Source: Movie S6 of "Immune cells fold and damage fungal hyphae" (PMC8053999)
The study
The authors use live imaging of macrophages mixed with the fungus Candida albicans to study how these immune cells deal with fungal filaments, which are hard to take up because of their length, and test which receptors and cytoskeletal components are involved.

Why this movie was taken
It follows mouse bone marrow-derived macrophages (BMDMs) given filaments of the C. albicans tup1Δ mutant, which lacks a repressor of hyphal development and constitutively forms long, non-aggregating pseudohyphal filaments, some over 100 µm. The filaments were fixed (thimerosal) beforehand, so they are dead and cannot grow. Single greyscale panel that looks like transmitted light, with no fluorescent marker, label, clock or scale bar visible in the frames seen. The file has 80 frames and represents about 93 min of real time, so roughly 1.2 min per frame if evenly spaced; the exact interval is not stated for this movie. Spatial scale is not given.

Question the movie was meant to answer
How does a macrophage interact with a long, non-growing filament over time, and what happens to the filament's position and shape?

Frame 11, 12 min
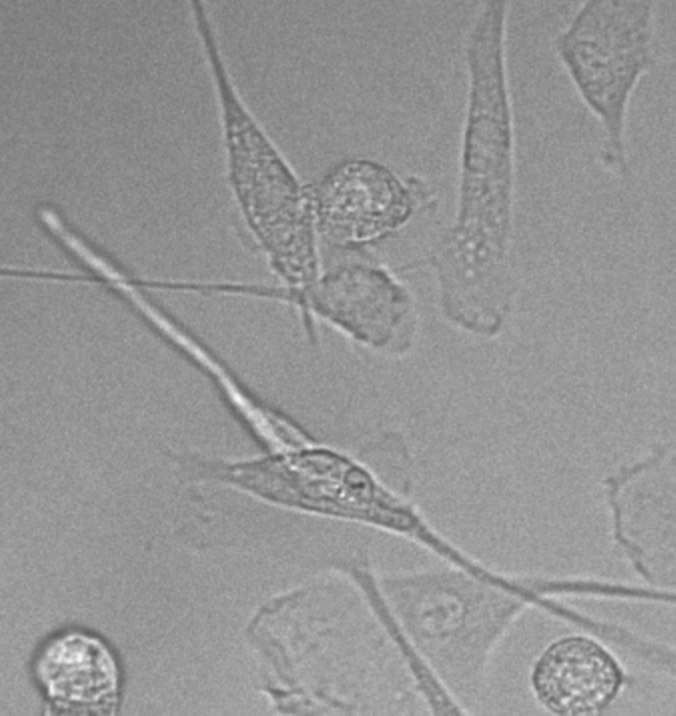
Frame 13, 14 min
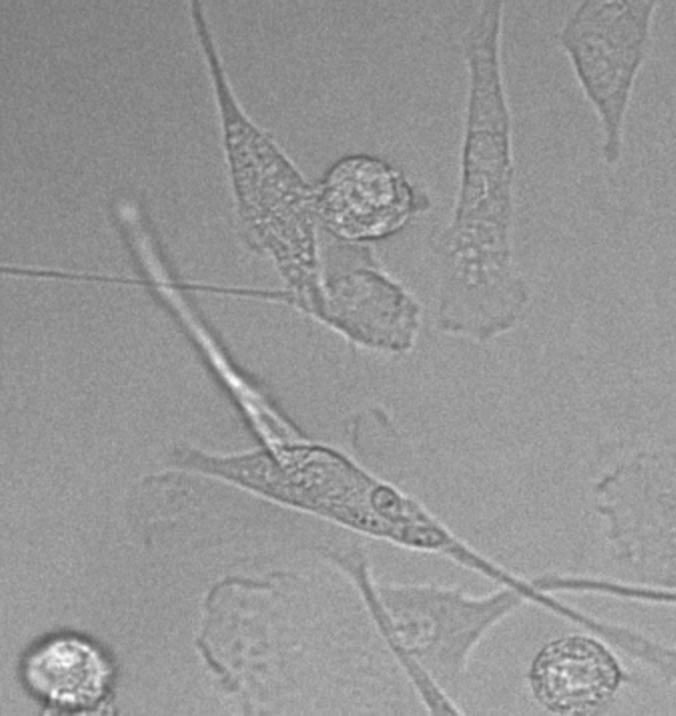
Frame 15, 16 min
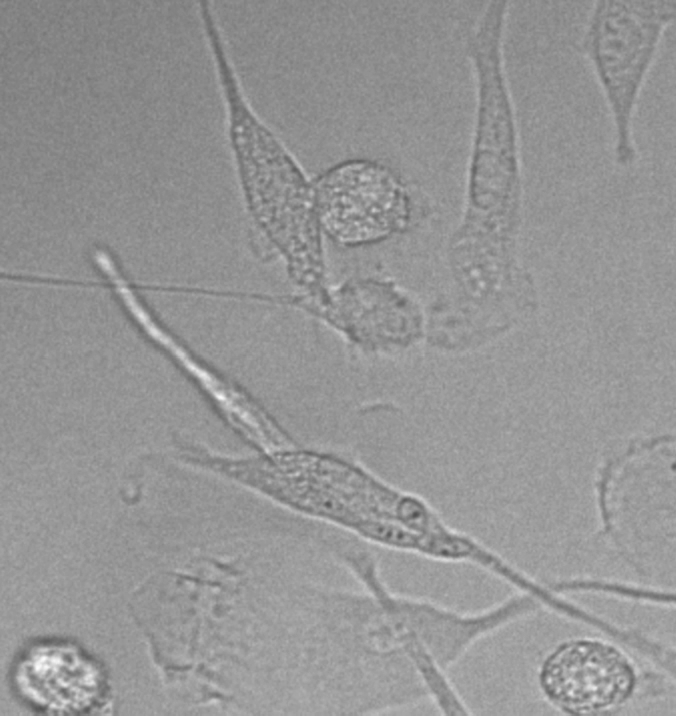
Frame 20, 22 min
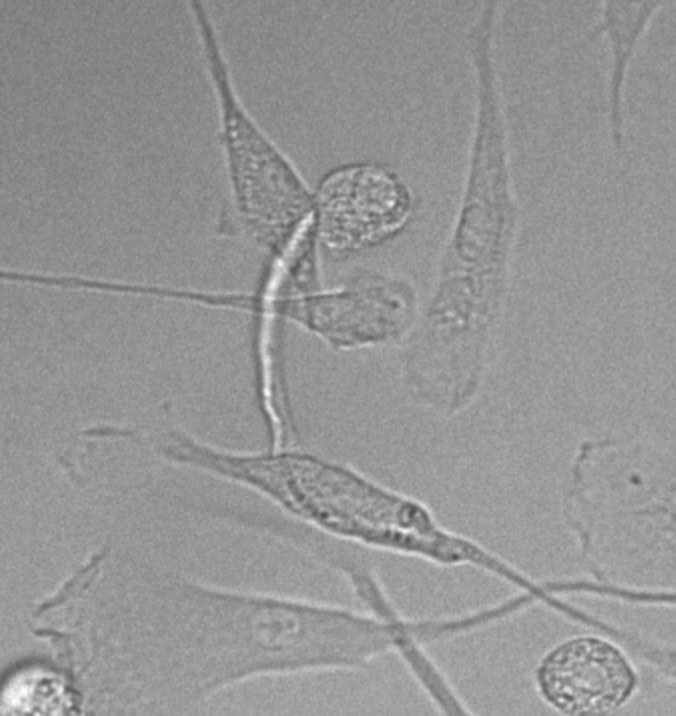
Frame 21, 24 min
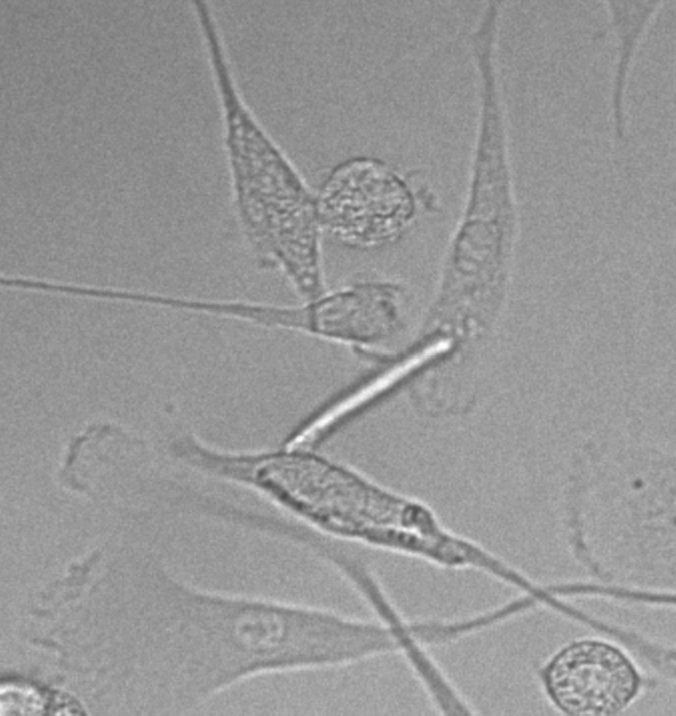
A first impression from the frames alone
Inward pulling stops when the engulfed end reaches the tail neck, and folding follows: a possible jam-then-fold switch. Seen: from 12 to about 16-18 min the engulfed side branch slides toward the tail while the exposed shaft shortens. By 18-21 min the branch and nearby dark dots sit where the body narrows into the tail and move little further. Between 21 and 24 min the exposed arm swings over and the angle at the cup closes sharply. Inference: a stiff rod can be drawn in only until its inner end meets the far end of the cell. Continued force at the cup would then bend the rod instead of translating it. Cell length would thus decide when, and roughly where, the filament folds, without a separate folding programme. One event cannot separate cause from sequence.

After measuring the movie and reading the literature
Filament stalls, membrane climbs it, then it folds
In one filmed macrophage, a long dead fungal filament was pulled inward until its inner end had pushed back the cell's tail, a membrane sleeve then climbed the part still sticking out for about six minutes, and only then did the filament fold; what caused the fold was not tested.

The test that matters most came out against the proposed switch. If contact of the inner end with the cell's far end triggered folding, a fold should soon follow. In the other movies it did so in 1 of 5 events: promptly in the bottom cell of S7, about 10 frames later in S8, about 40 in the upper cell of S7, 75-115 in S9, and not in view in S10. A filament end did lie at a cell pole before all 4 of those folds, so contact is common and not sufficient. Causal tests with shaped cells or force and actin markers cannot be run on these files.

What is seen in the main cell is real but was partly misread. The side branch slides about 61 pixels in four frames and stops at frame 15-16. Outside plus inside length stays 464-489 pixels from frame 11 to 20, so a rod is being hauled in and focus is not to blame. The angle at the cup then jumps from 45 to 114 degrees at frames 20-21.

The inner end did not arrive at a waiting barrier. Branch-to-neck distance is 69-74 pixels from frame 11 onward: the tail taper moves back with the filament, from about x=390 after contact to about 477. Nor did folding follow at once: about five frames, six minutes, pass with little change in angle. During them a membrane sleeve, read by eye, climbs from about 95 to beyond 180 of 260 pixels. The sleeve and a 20-40 degree bend already existed during sliding, and the covered length grows steadily throughout, from about 242 to over 404 pixels. Engulfment therefore never paused; only the rod did.

My reading, about 50% and for this event alone, is continuous engulfment that changes from hauling to climbing, with a separate active fold afterwards. Why the rod stopped and what bent it are untested. Strict jam-then-fold stays possible (about 20%). In the bottom cell of S7 sliding may have lasted to one frame before the fold, so a pause is not shown there.

The paper's Fig. 1B shows this event without describing the halt or sleeve in the text I read; its inhibitors show folding needs actin and myosin II. The nearest paper opened, on nanowires, reports partial uptake, a pseudopod along the fibre and then bending. What is left as new is the timing in one cell. That cell length sets when or where a filament folds is not supported.

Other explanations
1. Strict jam-then-fold as proposed (about 20%): continued pull at the cup buckles a rod whose end is stopped. For: order in S6; conserved length; S7 bottom cell; the filament slips back from the tail after the fold. Against: end at the taper since f11; about 6 min lag with little rise in angle; prompt fold in only 1 of 5 other events.
2. Cell contraction around an end-to-end filament folds it, cell length mattering only then (about 15%; best fit for S7 upper f62-72 and S9 f116-144). Against here: the main cell stays elongated through f21.
3. Weak septal joint sets the place and any force suffices (compatible with the others as to place). The paper says folds are often at septa; S7 bottom shows several sharp corners on one filament, the second outside the body. Septa are not resolved at the main hinge. This also weakens the claim that cell length sets fold position.
4. Passive swinging of a tethered arm, neighbour contact or medium flow (about 15%). The arm drifted and rotated in f5-12 and overlies neighbours at f20-21. Against: a sharp, lasting hinge, later drawn into the cell.
5. Focus or projection artefact: rejected for slide and stop, since summed length is conserved f11-20; it does limit the angles, which are projected.

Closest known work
Nearest opened: PMC12998087 (passages). Rat alveolar macrophages and long silver nanowires: a fibre partly taken up, a pseudopod extending along the shaft, then arcing and bending, the internalised segment buckling; cell diameter decides whether a bent fibre fits. Same: order of steps and role of cell size. Left as new here: timing of the rod's halt against a stretched tail and steady coverage through it, in one fungal filament with a sharp hinge.
PMC8053999 (source, opened): same event in Fig. 1B; folding as a phenomenon, no halt, sleeve or length analysis in what I read.
PMC10581180 (opened, passages): Cx43 and membrane repair promote hyphal folding; growing hyphae, molecular, no jam timing in the passages read.
PMC5897098 (abstract only): frustrated tubular phagosomes on long hyphae with an F-actin cuff; no folding in the abstract.

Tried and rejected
Whole-frame phase correlation for drift: unreliable, many cells move. S7 bottom cell: background templates matched poorly (0.2-0.6). Corrected bud position reads 111, 106, 107, 125, 122 px for f94-98, so sliding may have gone on to f97, one frame before the fold; this counts against an earlier statement that it ended at f94-95, and the pause there is not measurable. Ring and dot tracking failed at f22. Focus change as cause of shaft shortening: rejected by conserved length. One buckling search returned only engineering papers; one on filamentous bacteria showed nothing on folding. S1-S5 and S11 were not opened.

